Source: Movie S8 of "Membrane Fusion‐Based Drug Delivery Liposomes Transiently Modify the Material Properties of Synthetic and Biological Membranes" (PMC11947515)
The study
The authors add positively charged liposomes to giant synthetic vesicles and to living human embryonic kidney (HEK) cells, and use confocal and fluorescence lifetime imaging (FLIM) to test cargo delivery and what the liposomes do to the receiving membranes.

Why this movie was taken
It is the no-liposome control for the lifetime experiments on cells. Living HEK cells at 37 °C were labelled with FliptR (1 µM in the medium), a plasma membrane probe whose fluorescence lifetime depends on how tightly the lipids are packed (longer lifetime, tighter packing). It is a single panel. Colour gives the fast lifetime, from 3 ns (blue) through green and yellow to 6 ns (red); brightness gives photon counts (1 to 500), as shown by the two bars on the right. The clock at top left runs from 0 to 30 min over 7 frames. Each FLIM image typically takes about 27 s to acquire. No scale bar is shown.

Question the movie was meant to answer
Without liposomes, where is the FliptR signal in the cells, and do its location or lifetime change over the observation period?

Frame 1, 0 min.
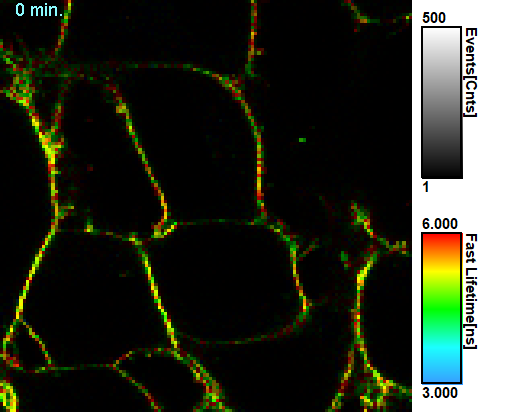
These HEK cells form a packed patch with open spaces between some of them, and FliptR marks the lipid bilayer enclosing each one. FliptR is known to insert among the lipid tails and to form non-fluorescent micelles in water (PMC6333237), so it can stay in the medium and keep exchanging with the membrane. Tightly packed lipids, rich in cholesterol and sphingomyelin, flatten its two ring systems and lengthen its lifetime; membrane tension can also shift it. Without liposomes, the movie tests whether normal membrane turnover, endocytosis or the probe itself changes this readout.

At the start, the plasma membrane holds nearly all the visible probe, in continuous outlines. Several cells also show a very faint, shorter-lifetime haze in the cytoplasm around a dark nucleus, only a few per cent of the border signal, probably probe in less ordered internal membranes or autofluorescence. The tall, narrow space beside the large edge cell lacks this haze and receives finger-like projections, probably filopodia or microvilli, so it is probably a gap between cells. Signal is strong along some contacts, where two bilayers lie together, and at corners where membrane is probably folded. Other contacts look much dimmer, possibly because polarised excitation favours certain membrane orientations, so this need not mean less membrane.

Border lifetimes lie mostly between about 4.5 and 6 ns and average about 5.2 ns, consistent with a well-ordered plasma membrane. Dim and bright pixels share that average but dim ones scatter far more, so the mixture probably reflects photon noise rather than lipid domains.

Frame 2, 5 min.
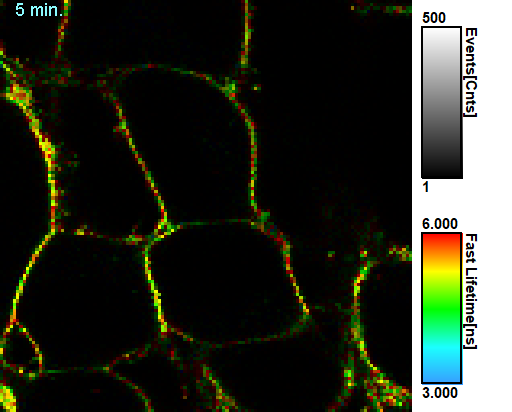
The cells keep adjusting their contacts while the membrane itself stays in the same state. Borders shift by different amounts across the patch, so stage drift alone does not explain it. The contact between the two large lower cells has shortened, and at its lower end the compact corner has loosened into dim, scattered membrane, with the neighbouring cell edges now separated. A thin membrane that branched from the large edge cell's border at the top of the narrow gap has also faded to a dim trace. Actomyosin pulling on the junctions is a possible cause, although a slight focus change would also bring a different level of these sloping walls into view.

Several finger-like projections have disappeared or been replaced by others along the same edges, and the rounded cell has lost much of its ragged fringe. This fits protrusions that extend and retract within minutes, probably by actin turnover.

FliptR remains at the plasma membrane and the cytoplasmic haze is still very faint, so five minutes of normal endocytosis has not visibly loaded bright internal compartments. Border lifetimes still average about 5.2 ns, so this reshaping has not detectably changed lipid packing.

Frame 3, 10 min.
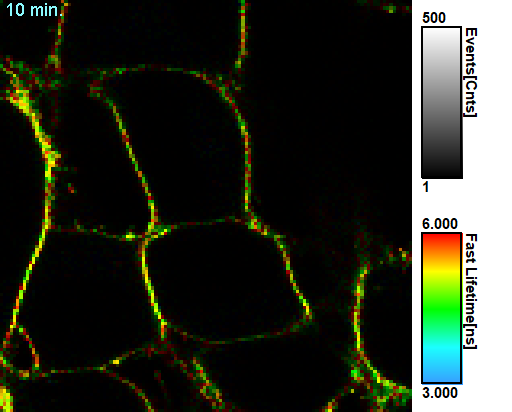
The central cells are sliding together without any visible change in the membrane's lipid state. Both side edges of the tall cell, and the large edge cell's border across the narrow gap, have moved the same way, away from the rounded cell, while the rounded cell and the outer wall of the neighbouring lower cell barely moved. Uneven actomyosin pull or cell crawling probably drives this. The tall cell's edge facing the gap has lost its small bump and straightened, and its lower end now lies closer to alignment with the contact between the two lower cells. At its upper end the loose membrane has gathered into a sharper corner, whereas the bright corner across the same cell has become more diffuse; folds may be rearranging, though focus could contribute.

Fewer projections reach into the gap from the large cell's border. An isolated speck beside it could be a protrusion cut in cross-section or shed membrane; if this space is extracellular, an endocytic vesicle is less likely.

FliptR otherwise stays at the plasma membrane, with lifetimes still averaging about 5.2 ns. The cytoplasmic haze is slightly stronger in some cells, but no bright internal compartments have appeared and border lipid packing has not shifted.

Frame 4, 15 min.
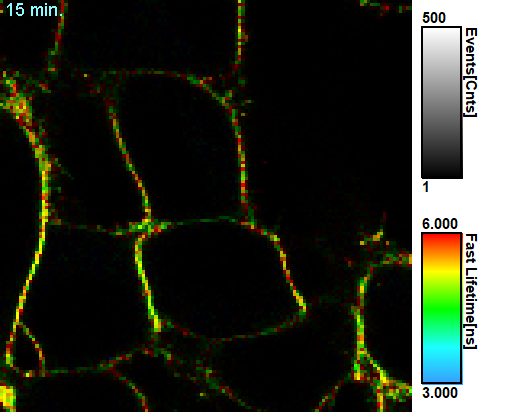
The cells keep remodelling their junctions and surface projections, while FliptR still reports the same membrane state at the borders. The central group has shifted again in the same direction, but the rounded cell across the open space and the small three-sided profile at the opposite edge have not followed, so much of this is probably real movement of cells. Where the tall cell meets the two lower cells at the corner of the narrow gap, separate bright spots have merged into a broader patch, probably membrane gathering as the junction is pulled. The tall cell's edge and the contact below remain offset there, so the alignment suggested at 10 min has not progressed.

The tall cell's upper corner has loosened again, as has the folded band below the centre of the patch; folding or a small focus change could explain both. The isolated speck is gone, and faint, thin projections now reach from the large cell's border into the gap, which favours a protrusion without proving it. The rounded cell has again extended ragged projections.

At 15 min, border lifetimes still average about 5.2 ns. The cytoplasmic haze is a little stronger than at the start in several cells, but remains only a few per cent of the border signal.

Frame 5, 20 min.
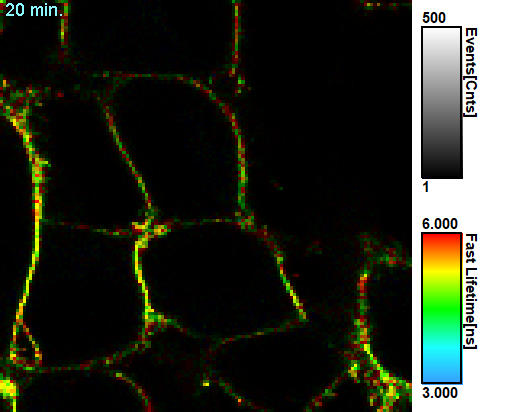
The patch keeps remodelling, and its central cells are still moving away from the rounded cell. The narrow gap has widened by about a tenth as the large edge cell's border pulled back from the tall cell, while the cell above did not follow, so cells are moving relative to one another, probably by uneven cortical tension or crawling. The space between the rounded cell and the neighbouring lower cell has also grown. The thin projections into the narrow gap are mostly gone, leaving a short stub, which fits actin-based protrusions retracting within minutes.

At the junction in the gap's corner, the membrane patch has spread down the contact between the two lower cells and looks lumpier, but its bright area is the largest so far. Membrane is therefore probably still gathering there rather than dispersing, although focus could contribute. Below the centre, the folded band has thinned to faint traces and one bright spot.

After 20 min, FliptR still labels mainly the cell borders, at an average lifetime of about 5.2 ns. The shorter-lifetime haze around the nuclei is stronger than at the start in several cells, consistent with slow transfer or uptake of probe. Routine shape change and turnover produce no visible lifetime shift at the border.

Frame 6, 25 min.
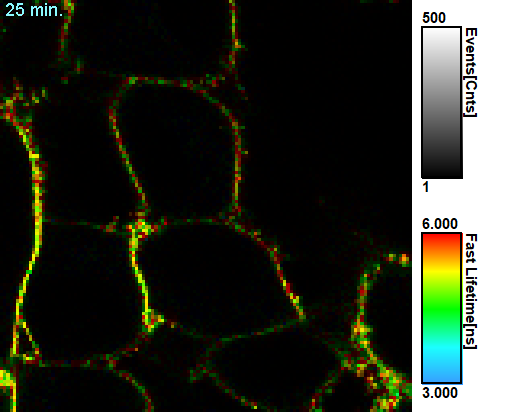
The tall cell is becoming shorter as its upper border comes down toward the lower cells; it is now about 13% shorter than at the start. Its edge facing the narrow gap curves smoothly into a rounded upper corner, where the membrane was loose and indistinct before. That edge has also steepened slightly, and the cell above has narrowed a little. These uneven movements fit changing cortical tension, although a focus shift through a domed cell could shorten its outline too. The slow shift of the central cells away from the rounded cell has almost stopped, leaving a space about a quarter wider than at the start beside the neighbouring lower cell.

At the junction in the gap's corner, the spots have regrouped into a compact patch, and most of the membrane gathered there remains. Below it, the edge of the lower cell is traced more continuously, with a short stub extending into the space between cells. The rounded cell has lost most of its ragged projections, consistent with retraction.

After 25 min, FliptR still outlines the plasma membrane at an average lifetime of about 5.2 ns, even where borders moved, while the faint cytoplasmic haze remains above its starting level.

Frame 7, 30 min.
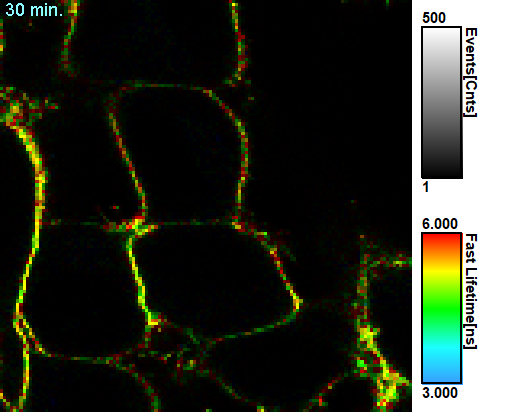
Over the last interval the HEK cells keep reshaping their contacts, and the lipid state reported by FliptR at their borders still holds. At the edge of the patch, the small three-sided profile is squeezed to a slit, about a third of its starting width. Its two side walls had been drawing together throughout; now the outer one has moved inward sharply and continues into a long wall below. A neighbouring cell probably pushes or is pulled inward there, although a focus change could contribute, and the profile is too small to tell whether it is a cell tip or a space. The tall cell's outer edge has bulged back toward the open space, so the central group's earlier shift has paused or partly reversed.

At the junction in the narrow gap's corner, the compact patch has spread along the contacts and a fine projection reaches into the gap. Below the centre, fine scattered membrane fills the space between cells, probably interlacing projections. The rounded cell again bears projections.

After 30 min, FliptR remains concentrated at the plasma membrane, with an average lifetime of about 5.2 ns in every frame. The faint haze around the nuclei, with a lifetime of roughly 4 to 4.5 ns, is about 1.3 to 2 times stronger than at the start, while nearby open space did not brighten, so a little probe probably reaches less ordered internal membranes. Neither turnover nor prolonged probe exposure visibly altered border packing, although small shifts would need pooled decay fits to detect.

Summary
FliptR lights up when it inserts among membrane lipids, and its lifetime reports how tightly they are packed. In these liposome-free HEK cells it outlines the plasma membranes from 0 to 30 min, with border lifetimes mostly between 4.5 and 6 ns and an average of about 5.2 ns in every frame. A very faint, shorter-lifetime haze surrounds the nuclei and grows about 1.3 to 2 times.

The cells themselves are active. The tall, narrow space beside the tall cell is probably a gap between cells, because it lacks this haze and receives projections. The central cells shift steadily away from the rounded cell until about 25 min, while the rounded cell does not follow, so drift alone cannot explain it. The tall cell shortens by about 13%. Membrane gathers at the junction in the gap's corner, up to about 20 min, and much of it stays. Finger-like projections come and go, probably through actin turnover. A small three-sided profile at the edge narrows throughout, ending as a slit. Uneven actomyosin tension or crawling is the probable cause; focus changes may contribute. Cell arrangement and border lipid state persist.

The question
Location: FliptR is overwhelmingly in the plasma membrane, including contacts, corners and projections, and stays there. The exception is the cytoplasmic haze, a few per cent of the border signal. It brightens while open space and border signal do not, so slow transfer or uptake into less ordered internal membranes is likely; autofluorescence or focus could contribute. In HeLa Kyoto cells the same probe gave 87% of its counts at the plasma membrane (PMC12922593).

Lifetime: the border average varies by only about 0.04 ns, without a trend. The same readout falls from about 5.0 to 4.1 ns in the paper's liposome-treated movie, although that includes non-border material. Here about a fifth of border pixels sit at the 6 ns end of the scale, so longer lifetimes could be masked. Pooled decay fits from several fields would settle small changes.

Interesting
1. Border brightness follows orientation. Walls running up and down the field are about twice as bright as those running across it, in every frame. Polarised excitation of oriented FliptR is likely (moderately sure); wall tilt or apposition could also contribute. Rotating the polarisation or the dish would test this.

2. The junction in the gap's corner gains bright membrane area, about 1.6-fold by 20 min, without a sustained lifetime change. It could be a reservoir of folds that buffers tension (low to moderate confidence, because focus could mimic it). Fast z-stacks with an actin marker, with and without a myosin inhibitor, would test this.

3. Lifetime colours are more uniform along the brightest contacts and more scattered along dim ones. Their averages match, at about 5.2 ns, while the spread falls from about 0.8 ns in dim pixels to 0.3 ns in bright ones. Photon noise therefore explains most of this (fairly sure), rather than different lipid order. Fits to equal numbers of pooled photons per contact would confirm it.

